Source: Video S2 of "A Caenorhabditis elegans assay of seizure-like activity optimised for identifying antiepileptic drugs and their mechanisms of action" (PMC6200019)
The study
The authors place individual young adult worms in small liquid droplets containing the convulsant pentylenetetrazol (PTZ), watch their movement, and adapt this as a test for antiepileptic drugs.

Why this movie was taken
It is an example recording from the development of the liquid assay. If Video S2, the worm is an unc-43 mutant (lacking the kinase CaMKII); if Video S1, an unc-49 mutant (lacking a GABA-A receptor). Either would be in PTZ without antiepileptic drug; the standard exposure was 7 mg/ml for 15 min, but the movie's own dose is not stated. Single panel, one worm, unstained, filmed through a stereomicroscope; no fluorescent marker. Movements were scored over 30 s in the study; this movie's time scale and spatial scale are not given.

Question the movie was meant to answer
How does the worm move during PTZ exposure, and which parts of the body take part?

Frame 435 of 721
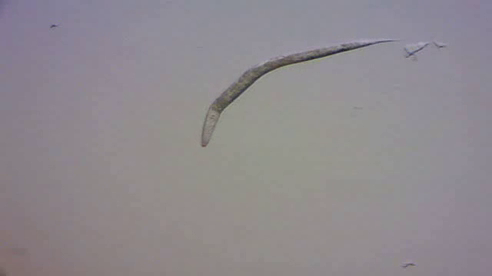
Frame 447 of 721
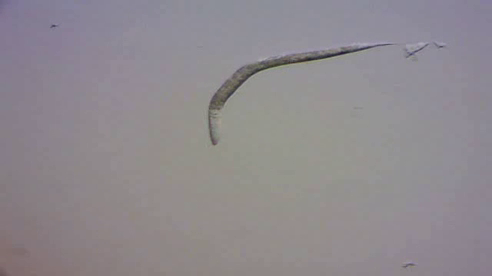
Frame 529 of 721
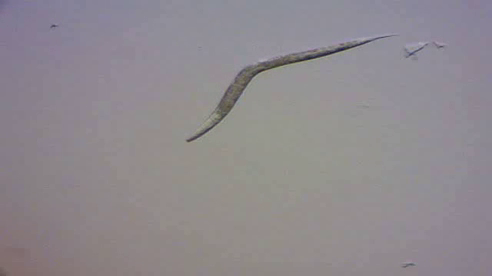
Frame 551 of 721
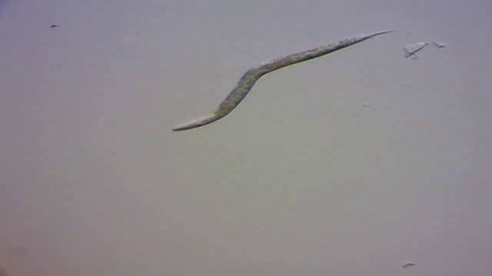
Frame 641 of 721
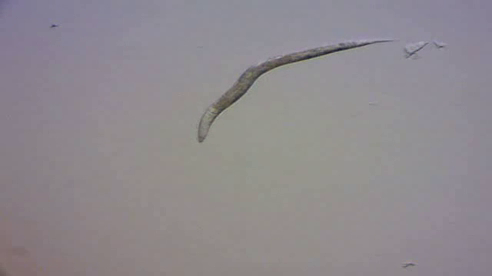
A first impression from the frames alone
Brief whole-body event: the tail flexes in while the head flicks out, and the ends draw together. Seen: between 551 and 556 the tail tip comes inward and headward. In the same few frames the head tip rises outward by about half a body width. By 577 both have partly or fully returned. The head-to-tail-tip distance falls by roughly 5% by eye and then recovers. The earlier note treated this as an isolated tail twitch with a nearly still head, but the sheet suggests both ends took part. Inference: activity at both ends within a few frames is not what a head-to-tail wave would give. It could be a brief co-activation or co-contraction of body-wall muscle, which makes it the best single candidate for a convulsion-like event here. Established knowledge: worms lacking GABA signalling to muscle can shorten because dorsal and ventral muscle contract together.

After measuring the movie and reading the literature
A single tail twitch with slight mid-body shortening
In one worm in a seizure-drug recording, the nearly still rear makes one quick tail bend just after a small head flick, while the body behind the mid-point looks about 3% shorter; whether this is muscle contraction or a slight tilt could not be tested.

What cannot be settled comes first. This is one worm, with one strong tail event and one weak one. There is no muscle signal, no focal depth, no frame rate and no no-drug recording of the same worm, so neither contraction nor a drug effect can be shown.

What is seen is clear enough. For most of the recording the worm moves its head and bends about a mid-body kink while the rear stays nearly straight. Around frame 555 the tail bends inward, from +0.4 degrees at 553 to -14.0 at 559 and -18.4 at 567, relative to the body behind the kink. It is the fastest tail bend in the movie and is visible by eye. By 577 it has only partly straightened. A head flick accompanies it, but starts 2-4 frames earlier and is returning while the tail still bends. Of three outward head flicks between frames 531 and 601, one goes with a sharp tail bend, so the pairing may be chance.

The reported drop in end-to-end distance exists at 557 (245.9 to 236.4 px), but recovers within a few frames along with the traced outline. Much of it is probably the thin tail tip fading as it moves. Gut texture, which avoids the tip, shows the body 92-195 px behind the head shortening from 103 to 100 px between 551 and 559, the fastest such change in the movie. Against a contraction reading, that segment was already shortening, stays short after the twitch, and is just as short around frames 320-360 with no twitch. A slight tilt could give the same 3%. A weaker event at 165-180 does pair the same two changes.

A one-sided contraction of the rear is the best reading, at about even odds. A whole-body convulsion is unlikely: the front gut segment does not shorten beyond tracking error, and mmc3, probably the unc-43 example, shows much larger length changes again and again. The event was found in neither of the two other movies measured.

The paper describes unc-49 worms in PTZ as head-bobbing with a paralysed posterior, and unc-43 worms as convulsing along the whole body. Fig. 1 scores only the presence and number of convulsions. Seven numbered videos match mmc2-mmc8, so this file is more likely S1, unc-49, though regular head bobs were not clearly seen. Worms lacking GABA signalling are known to shrink, and convulsions in another mutant can be regional after a nerve-cord cut. The event is real, small and of a known kind.

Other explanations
1. Tilt or roll of the rear, shortening only in projection, or posture-linked change in apparent length: about 0.25. For: bright fringe along the tail's upper edge changes during flexion; 3% needs only about 14 deg of tilt; length follows posture through the movie. Against: the change is fastest exactly during the in-plane bend. 
2. Whole-body co-contraction (first reader's inference): about 0.08. For: near-simultaneous change at both ends, about 3% shortening. Against: front gut segment unchanged within error, head leads, 1 of 3 flicks paired, far smaller than in mmc3, no recovery with the tail. 
3. Posterior contraction of the defecation cycle: about 0.07. For: it shortens the rear (established knowledge). Against: no expulsion or later anterior contraction identified; one-sided bend. Untestable without frame rate. 
4. Compression or tip visibility alone: under 0.05 for the bend, but likely for much of the recovering end-to-end dip. 
5. Head-to-tail swimming wave: about 0.05. The body between kink and tail bends only about 3 deg, so no travelling bend is seen; but the head does lead the tail.

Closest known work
Nearest: PMC6200019 (source, opened): same assay; 'paralysed posterior' for unc-49, 'full body convulsions and shrinking' for unc-43. What is left as new: one described posterior twitch with a measured 3% apparent shortening, in 1 worm. 
PMC2787625 (passages opened): worms without GABA transmission shrink when touched; acr-2(gf) worms shrink spontaneously. Same: axial shortening from unbalanced excitation. Differs: genotype, no PTZ, not a tail flexion. 
PMC7930185 (passages opened): after ventral cord lesion, acr-2(gf) convulsions arise independently in front and behind. Same: regional contraction is possible. Differs: lesioned worms, no PTZ. 
PMC11296113 (passages opened): unc-49 alleles shrink on head tap and show PTZ head bobs; no tail measurement in passages read. 
PMC7986531 (abstract opening only): GABA inhibition and fast undulation. Williams et al. 2004: not opened, cited in the source paper.

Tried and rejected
First midline clipped the tail, redone. Free patch tracking slid along the outline and was not used for lengths. The head-border and 52-92 px tracks jumped before about frame 530; movie-wide statistics from them were dropped. One angle script failed, rerun. First comparison of mmc3 and mmc8 gave no output, rerun at lower resolution. In mmc8 the 20% contour jumps are midline failures. The large single fall in mmc3 at about 405 was not checked by eye, so percentiles are quoted. Shortening as proof of co-contraction was rejected: equal lengths occur without a twitch.

